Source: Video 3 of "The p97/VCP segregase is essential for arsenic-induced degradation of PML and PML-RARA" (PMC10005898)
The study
PML is a protein found in discrete nuclear structures called PML nuclear bodies. The authors use human U2OS cells whose own PML gene was knocked out and which were given YFP-tagged PML (isoform V). They ask whether p97, an ATPase that pulls ubiquitinated proteins out of larger structures, has a role in what happens to PML when cells are exposed to arsenic.

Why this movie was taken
It is one of four matching conditions (untreated, arsenic, p97 inhibitor, both). Here the cells received only 5 µM CB-5083, an inhibitor of p97 ATPase activity, without arsenic. Green is YFP-PML; no other marker is shown. Single panel, widefield fluorescence at 37°C, shown as a maximum projection of 5 deconvolved planes 2 µm apart. One frame every 15 min for 6.75 h (28 frames). Scale bar 5 µm. The frames carry no treatment label or clock; the condition is taken from the file name and caption.

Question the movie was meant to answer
Do the number, size and brightness of PML bodies change over time when p97 is inhibited without arsenic, and if so how?

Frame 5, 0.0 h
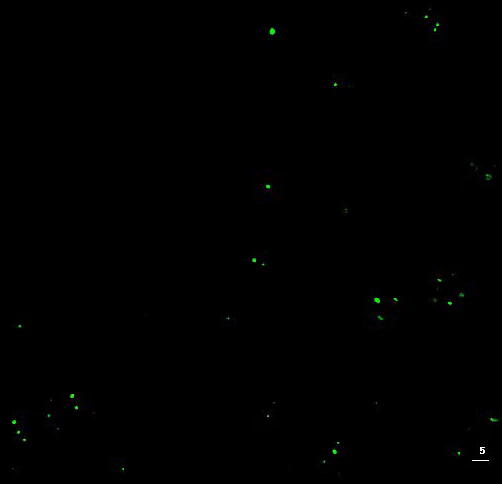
PML molecules assemble through their N-terminal RBCC domains into nuclear bodies, typically shells around an inner core. SUMO attached to PML, and SUMO-binding motifs in PML and its partners, help hold these together and recruit proteins such as SP100 and DAXX. Other work shows that arsenic boosts PML SUMOylation, the ubiquitin ligase RNF4 ubiquitinates the SUMO chains, and proteasomes degrade the PML. Isoform V has basal turnover too: losing RNF4 alone makes it accumulate [PMC3889398]. p97 could supply the force that pulls ubiquitinated PML out of the body. If p97 continually removes PML without arsenic, CB-5083 should make bodies brighten, grow or multiply; if that flux is small, they should stay steady.

Most PML bodies are probably out of the imaged depth here, so this is not a usable baseline. The recording opened with about 200 bodies, often ten or more per nucleus; only about 30 are left, after nuclei dimmed together over the preceding frames. The untreated movie dips at the same stage, which points to focus and not to the inhibitor. The one to five bodies left per group, and the dim ring-like outlines of a few, therefore say little about real number or shell structure. The cells that still show a large body, up to nearly 2 µm, hint that PML load differs between cells. The time since drug addition is not given.

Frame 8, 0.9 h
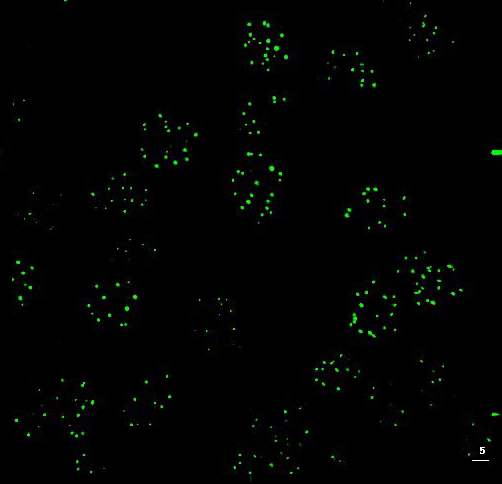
PML bodies come back into view across the whole field in a single step, which is refocusing and not assembly. About a dozen bodies at the lowest point become about 220 within one 15 min interval, close to the roughly 210 present when the recording opened, before focus was lost. Each cluster, roughly 15 µm across and probably one nucleus, again holds many compact bodies of about 1 µm or less. Bodies nucleating from dilute PML, or accumulating because p97 is blocked, should instead grow progressively and differ in timing between cells. Untreated cells in the matching movie return just as abruptly at about the same stage, so the jump does not depend on the inhibitor.

This frame is therefore a sound baseline. Cells differ in body size and brightness, supporting uneven PML expression: some nuclei carry about twenty bright bodies, others a few faint specks. No effect of p97 inhibition can be read from this interval.

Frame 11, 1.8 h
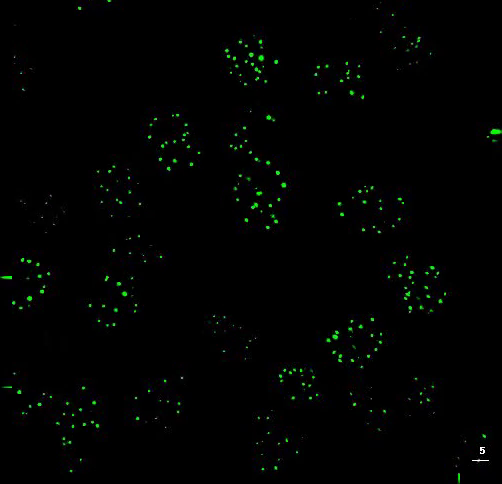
PML bodies persist with p97 inhibited and show no progressive accumulation. Cells keep about the same number and sizes of bodies (roughly twenty in the best-resolved nuclei), and weakly labelled cells stay weak. These counts have held since 0.9 h, which supports the refocusing explanation for the earlier jump.

What moves is mainly the nuclei: two neighbouring ones travel about 11 µm, probably with crawling cells, carrying their bodies along in recognisable constellations. That fits bodies confined within the nucleus, in other work often by surrounding chromatin. Neighbouring bodies shift slightly. One touching pair resolves into two, while a crowded group at one nuclear edge comes to include a large body, possibly by fusion. Rotation and overlap in the projection could explain both.

So any basal PML flux through p97 is too small or slow to detect so far, or balanced by reduced supply. Bright bodies may be display-saturated, hiding modest gains, and nothing here independently confirms p97 inhibition.

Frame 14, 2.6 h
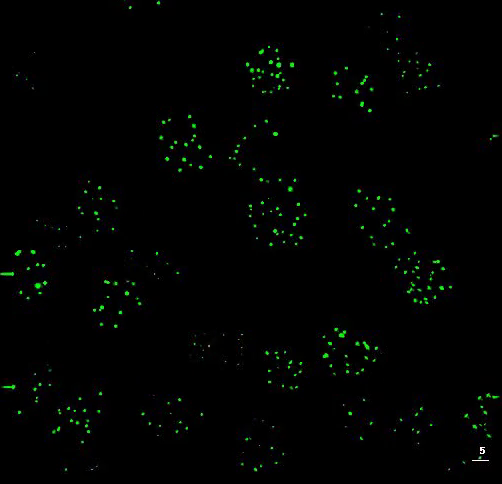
PML bodies are still holding steady with p97 inhibited: followed individually, most nuclei keep their approximate number and size range of bodies, and weakly expressing cells remain weak. The added time makes rapid basal PML removal through p97 less likely, although slow turnover, or loss balanced by supply, would look the same.

The bodies are not frozen. In the nucleus whose bodies trace an arc, a large body and its small neighbour stay side by side at first, then become one elongated body and finally a single compact one. Fusion is plausible, since PML bodies in other work can merge when they meet, but overlap in the projection is not excluded. In the large nucleus just below, one prominent body looks smaller by the end, while its largest body persists, so there is no shared trend toward growth or shrinkage.

Several nuclei shift by about 5–8 µm, probably with cell crawling, and carry their bodies along. Such movement and nuclear rotation can explain most of the rearrangement.

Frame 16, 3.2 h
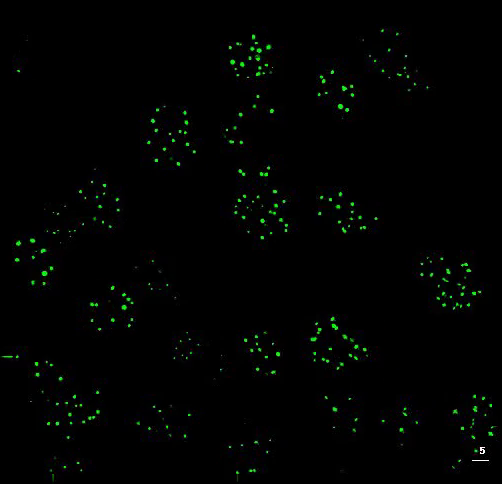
PML bodies still persist without a field-wide gain in number, size or brightness while p97 is inhibited: strongly and weakly labelled nuclei mostly keep their earlier character. The longer observation further weakens rapid p97-driven basal turnover.

Local remodelling continues. In the nucleus beside the uppermost bright one, a body becomes two-lobed, then appears as one large round body still flanked by a separate neighbour, and several small bodies nearby gather into a lobed cluster. Coalescence would enlarge a body without any extra PML, so this need not mean blocked removal. However, the compact body in the arc-shaped group, earlier read as a possible fusion, is now smaller; overlap or focus probably contributed there, weakening that reading.

Two formerly adjacent nuclei on the right move about 8–10 µm in opposite directions, probably as their cells crawl apart. The upper group also becomes more compressed, consistent with nuclear rotation or reshaping, but keeps a similar body count.

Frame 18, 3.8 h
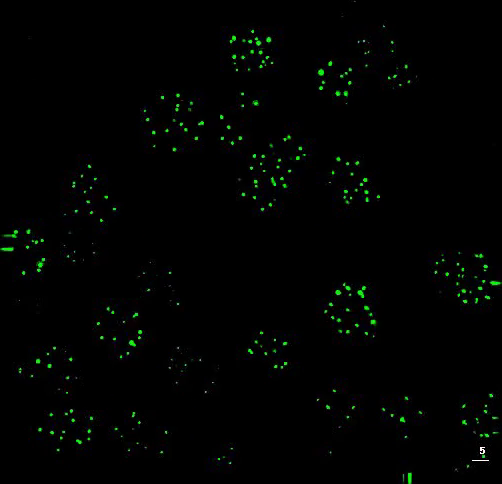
PML bodies show no shared rise in number or size with p97 inhibited. Nuclei keep roughly their earlier counts, and weak cells stay weak. The displayed PML signal summed over five fully visible nuclei is about 15% above its 0.9 h level, but unevenly: it rises in the central nucleus and the one right of centre, and hardly at all in the uppermost. That argues against rapid basal extraction by p97; slow or balanced turnover remains possible.

Individual bodies change in both directions. Beside the uppermost bright nucleus, a close pair at the nuclear edge gives way to one large round body, plausibly by fusion, while the large body highlighted at 3.2 h is now one of two similar-sized neighbours. This makes its earlier enlargement less secure as evidence of coalescence. In the arc-shaped group, a small body becomes large and rough-edged; depth or projection could contribute.

The bright nucleus right of centre shifts about 10 µm and rounds up, its bodies spreading into a rounder outline. At lower left, one broad group separates into two, probably neighbouring nuclei moving apart with their cells; division is not shown.

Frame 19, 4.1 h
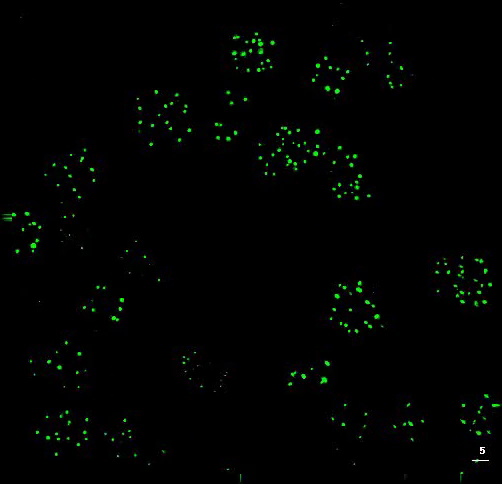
PML bodies keep their numbers with p97 inhibited. The bright central nucleus travels about 8 µm and reorients from upright to sideways beside its right-hand neighbour, yet keeps about twenty-five bodies. Nuclear turning and reshaping can therefore rearrange a whole constellation without PML assembly or loss. Several nuclei at left also shift by about 5–8 µm, probably with crawling cells.

Apparent enlargements are reversing. The large round body right of the uppermost nucleus is now smaller, and the arc-shaped group's rough, large body gives way to one of three similar bodies. This weakens the fusion suggested at 3.8 h; transient overlap or focus is more likely. The elongated body in the central nucleus is also gone, while two large round ones appear, but the rotation prevents matching them.

The lower-central nucleus, if it is the same one displaced by about 14 µm, is where PML really redistributes: within one interval about eleven bodies become six, several now much larger, while the group's summed signal does not fall (it is about a fifth higher). PML is therefore being gathered into fewer bodies and not removed. Clustering or fusion fits best, though stacking in projection is not excluded; no other nucleus changes this way.

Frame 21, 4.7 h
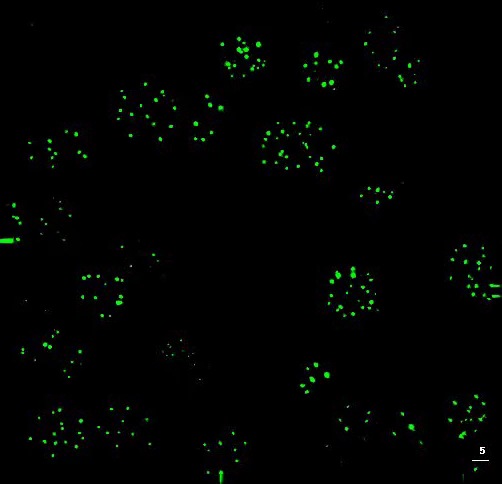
PML bodies keep their numbers in most nuclei with p97 inhibited: the bright central nucleus has about twenty-five, and the nucleus below its right-hand neighbour about twenty with its large bodies. Signal is creeping up, however. Summed over five fully visible nuclei it is about 20% above its 0.9 h level, and large bodies are becoming commoner. Untreated cells in the matching movie gain at least as much by this stage, so the creep is no evidence that p97 normally removes PML.

The central nucleus's right-hand neighbour is the exception. As it moves about 10 µm away, its bodies fall from roughly seventeen to eight and occupy a narrow strip, mostly in the last 15 min. The survivors are not larger and the summed signal drops by more than half, so tilting or partial exit from the imaged depth fits better than fusion. Mitotic reorganisation is possible but not shown.

At lower right, several bodies first draw close, then an adjoining pair gives way to one large body, plausibly by fusion, although overlap is not excluded. The lower-central nucleus keeps six bodies and its signal, so its earlier gathering was not momentary. A group brightening at the lower edge, where faint bodies were already present, is probably a nucleus moving back into view, not new PML assembly.

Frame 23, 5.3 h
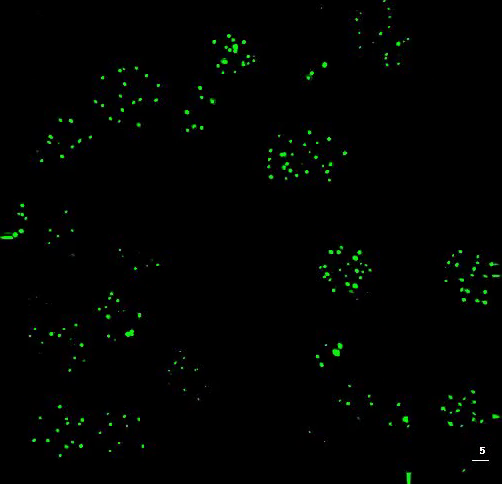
Two nuclei lose nearly all detectable PML bodies within 15–30 min, while most others keep theirs, so this is a cell-specific event and not general PML turnover. In the bright central nucleus's right-hand neighbour, the narrow strip gives way to one possible remnant, then nothing. The nucleus right of the uppermost one follows suit: about ten bodies flatten into a strip, then three or four remain with about a third of the signal. This repeated sequence makes mitotic entry, with rounding that lifts PML out of the imaged depth, likelier than the simple tilting favoured at 4.7 h; rounding before death or detachment is also possible. No daughter nuclei are seen. Nuclei followed in the matching untreated movie show no such abrupt loss, so the inhibitor may contribute, though one field per condition cannot prove it. The group at the lower edge also vanishes within one interval, perhaps by leaving view.

In the lower-central nucleus, six bodies become five as a central body enlarges and stays large, which supports local fusion. The central nucleus still holds about twenty-five bodies. Summed PML signal over five steady nuclei is about 25% above 0.9 h, a slow gain that untreated cells share.

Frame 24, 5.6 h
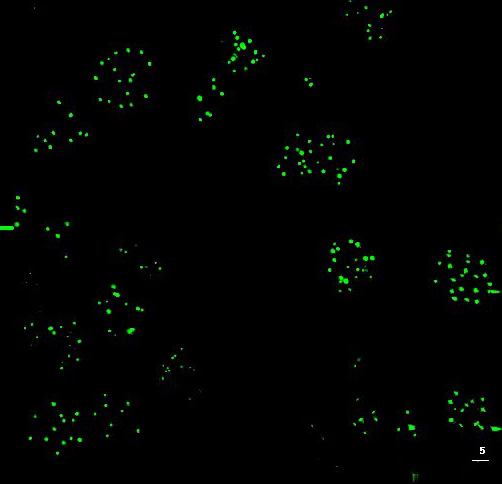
A third cell now loses almost all its detectable PML bodies, while most nuclei keep theirs. In the lower-central nucleus, five bodies, including the enlarged one, give way to two faint specks within one interval, with only a few per cent of the signal left. The nucleus right of the uppermost one shrinks further, from about three bodies to two or three small ones. Such abrupt loss in single cells does not fit gradual PML turnover; rounding that lifts PML out of the imaged depth is likelier.

Mitosis remains possible: in other work on U2OS cells, mitotic PML aggregates into fewer, larger bodies [PMC6721746], as this nucleus did beforehand. But no daughter nuclei appear, even where the first cell disappeared, so rounding from p97-inhibitor toxicity deserves equal weight; CB-5083 kills leukaemia cells after overnight treatment [PMC8986003]. The enlarged central body therefore supports fusion less securely than I said at 5.3 h, since it may reflect this reorganisation.

Surviving cells keep their counts: about twenty-five bodies in the bright central nucleus and about twenty in the right-edge nucleus. The latter, now almost wholly back in view, has visibly larger bodies than at 4.1 h, part of a slow enlargement that untreated cells also show.

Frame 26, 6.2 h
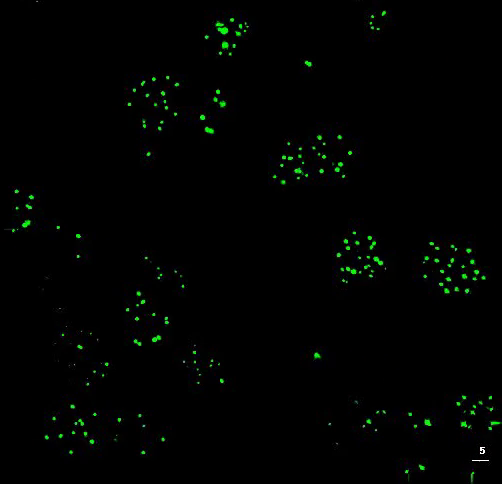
Some PML reappears in at least one cell that seemed to lose it. In the lower-central cell, two faint specks brighten into two distinct bodies, then give way to one compact bright body. This supports movement out of the imaged depth, but only about a quarter of the earlier signal returns, so the rest is either still hidden or lost. In the cell right of the uppermost nucleus, the two or three small bodies likewise end as one two-lobed body, with about a fifth of the original signal. Merging or stacking in depth could explain both. Few, large PML accumulations fit mitosis, but no daughter nuclei appear, so rounding from stress remains equally possible.

A fourth cell may be following: the upper-left group of about ten bodies is gone within 15 min, leaving at most one candidate remnant. In the uppermost nucleus, one body enlarges and a second follows while the smaller ones thin slightly, suggesting fusion or early reorganisation.

The bright central nucleus keeps about twenty-five bodies and the two below it about twenty each. Numbers are steady, but bodies have grown: summed signal over five persistent nuclei is nearly 40% above 0.9 h, and the right-edge nucleus has gained about half. Untreated cells gain at least as much, so this is not accumulation caused by p97 inhibition.

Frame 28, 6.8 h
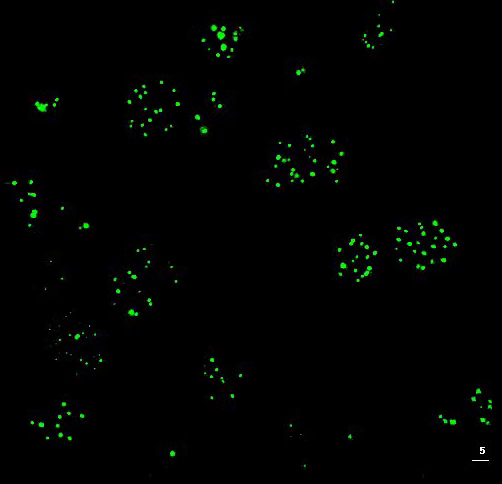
PML bodies end the movie little changed in number in most persistent nuclei but larger: the bright central nucleus has about twenty-five, the right-edge one about twenty-three and its left neighbour about fifteen, down from about twenty. Over the twenty 15-min intervals since refocusing (about 5 h), summed signal in five persistent nuclei rises by about 30%. Untreated cells gain about 70% in the same span, so nothing here shows extra accumulation from blocking p97. Rapid p97-driven basal extraction is unlikely, although slow or balanced turnover would be missed.

The upper-left cell's PML was not destroyed: four small bodies return, followed by one large irregular mass with about three small companions, and together these match the signal of the ten bodies before they vanished. Clustering fits mitotic or stress-related reorganisation, with rounding probably hiding PML in between. The cell right of the uppermost nucleus again shows two neighbouring bodies, so its two-lobed form at 6.2 h was more likely close apposition than fusion. The lower-central cell's bright body turns faint and ring-like, then disappears, so its fate is unresolved. A lower-left group drops from about five bodies to one, perhaps a fifth such case, and a weakly labelled lower-right group vanishes within one interval, perhaps a sixth. No daughter nuclei can be identified.

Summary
PML assembles into nuclear bodies, held together partly by SUMO–SUMO-binding contacts, from which p97 might extract ubiquitinated PML. The few bodies at 0.0 h reflect lost focus: about 210 bodies at the recording's start fade to about a dozen, then about 220 return together by 0.9 h. The untreated movie dips and recovers alike, so 0.9 h is the baseline. From then to about 4.7 h, most nuclei keep their body number, from about twenty-five in the bright central nucleus to faint specks in weak expressers. Nuclei travel and turn, probably with crawling cells, which rearranges bodies without assembly or loss. Bodies slowly enlarge, as they also do in untreated cells.

From 4.7 h, individual cells diverge. Several lose most detectable bodies within 15–30 min. In the upper-left cell the full PML signal returns as a large cluster (6.8 h), so rounding out of the imaged depth is likelier there than degradation; two others regain only a quarter or less. Mitosis or drug stress could cause this.

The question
Partly answered. With p97 inhibited and no arsenic, body number per persistent nucleus stays roughly steady. Size and displayed brightness rise modestly: signal summed over five persistent nuclei is about 20% above 0.9 h at 4.7 h and 30–40% above it at 6.2–6.8 h. Untreated nuclei gain about 70% over the same span, so the rise cannot be credited to p97 inhibition. The field-wide count falls late (about 260 bodies at 2.6 h, 160 at 6.8 h), partly because whole cells lose or cluster their bodies, not because all nuclei shed PML. Rapid basal extraction by p97 is therefore unlikely. Basal turnover of isoform V through RNF4 is known from other work [PMC3889398], so slow turnover, or loss balanced by reduced supply, could still be missed. Limits are display-saturated bodies, one field per condition, unknown time since drug addition, and a usable span of only about 5 h at the stated 15 min interval.

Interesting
1. Cells abruptly lose visible PML, and some regain it in clusters (4.7–6.8 h). I saw no such abrupt loss in the untreated movie, which favours a drug effect, either delayed mitosis or toxic rounding; CB-5083 causes apoptosis in leukaemia cells overnight [PMC8986003]. Confidence is high for the event, low for the cause. Test with H2B-mCherry, a death dye and deeper stacks in replicate fields.

2. Some nuclei gather PML into fewer, larger bodies without losing signal. The lower-central nucleus goes from about eleven bodies to six (3.8–4.1 h), and the uppermost from about twenty-one at 2.6 h to twelve, several large, at 6.8 h, with about 10% more signal. Fusion, or the aggregation seen in mitosis [PMC6721746], would do this; projection could contribute. Confidence is moderate. Faster three-dimensional imaging should show mergers with conserved YFP; photoconverting single bodies would separate fusion from exchange.

3. At lower left, many fine specks surround one larger body at 6.8 h, where about a dozen mid-sized bodies lay at 5.3 h. Detectable signal there falls by about a quarter, so fragmentation, focus change or another nucleus moving in are all possible. Confidence is low. Test by tracking nuclei with a DNA marker and staining for SP100 and DNA damage.

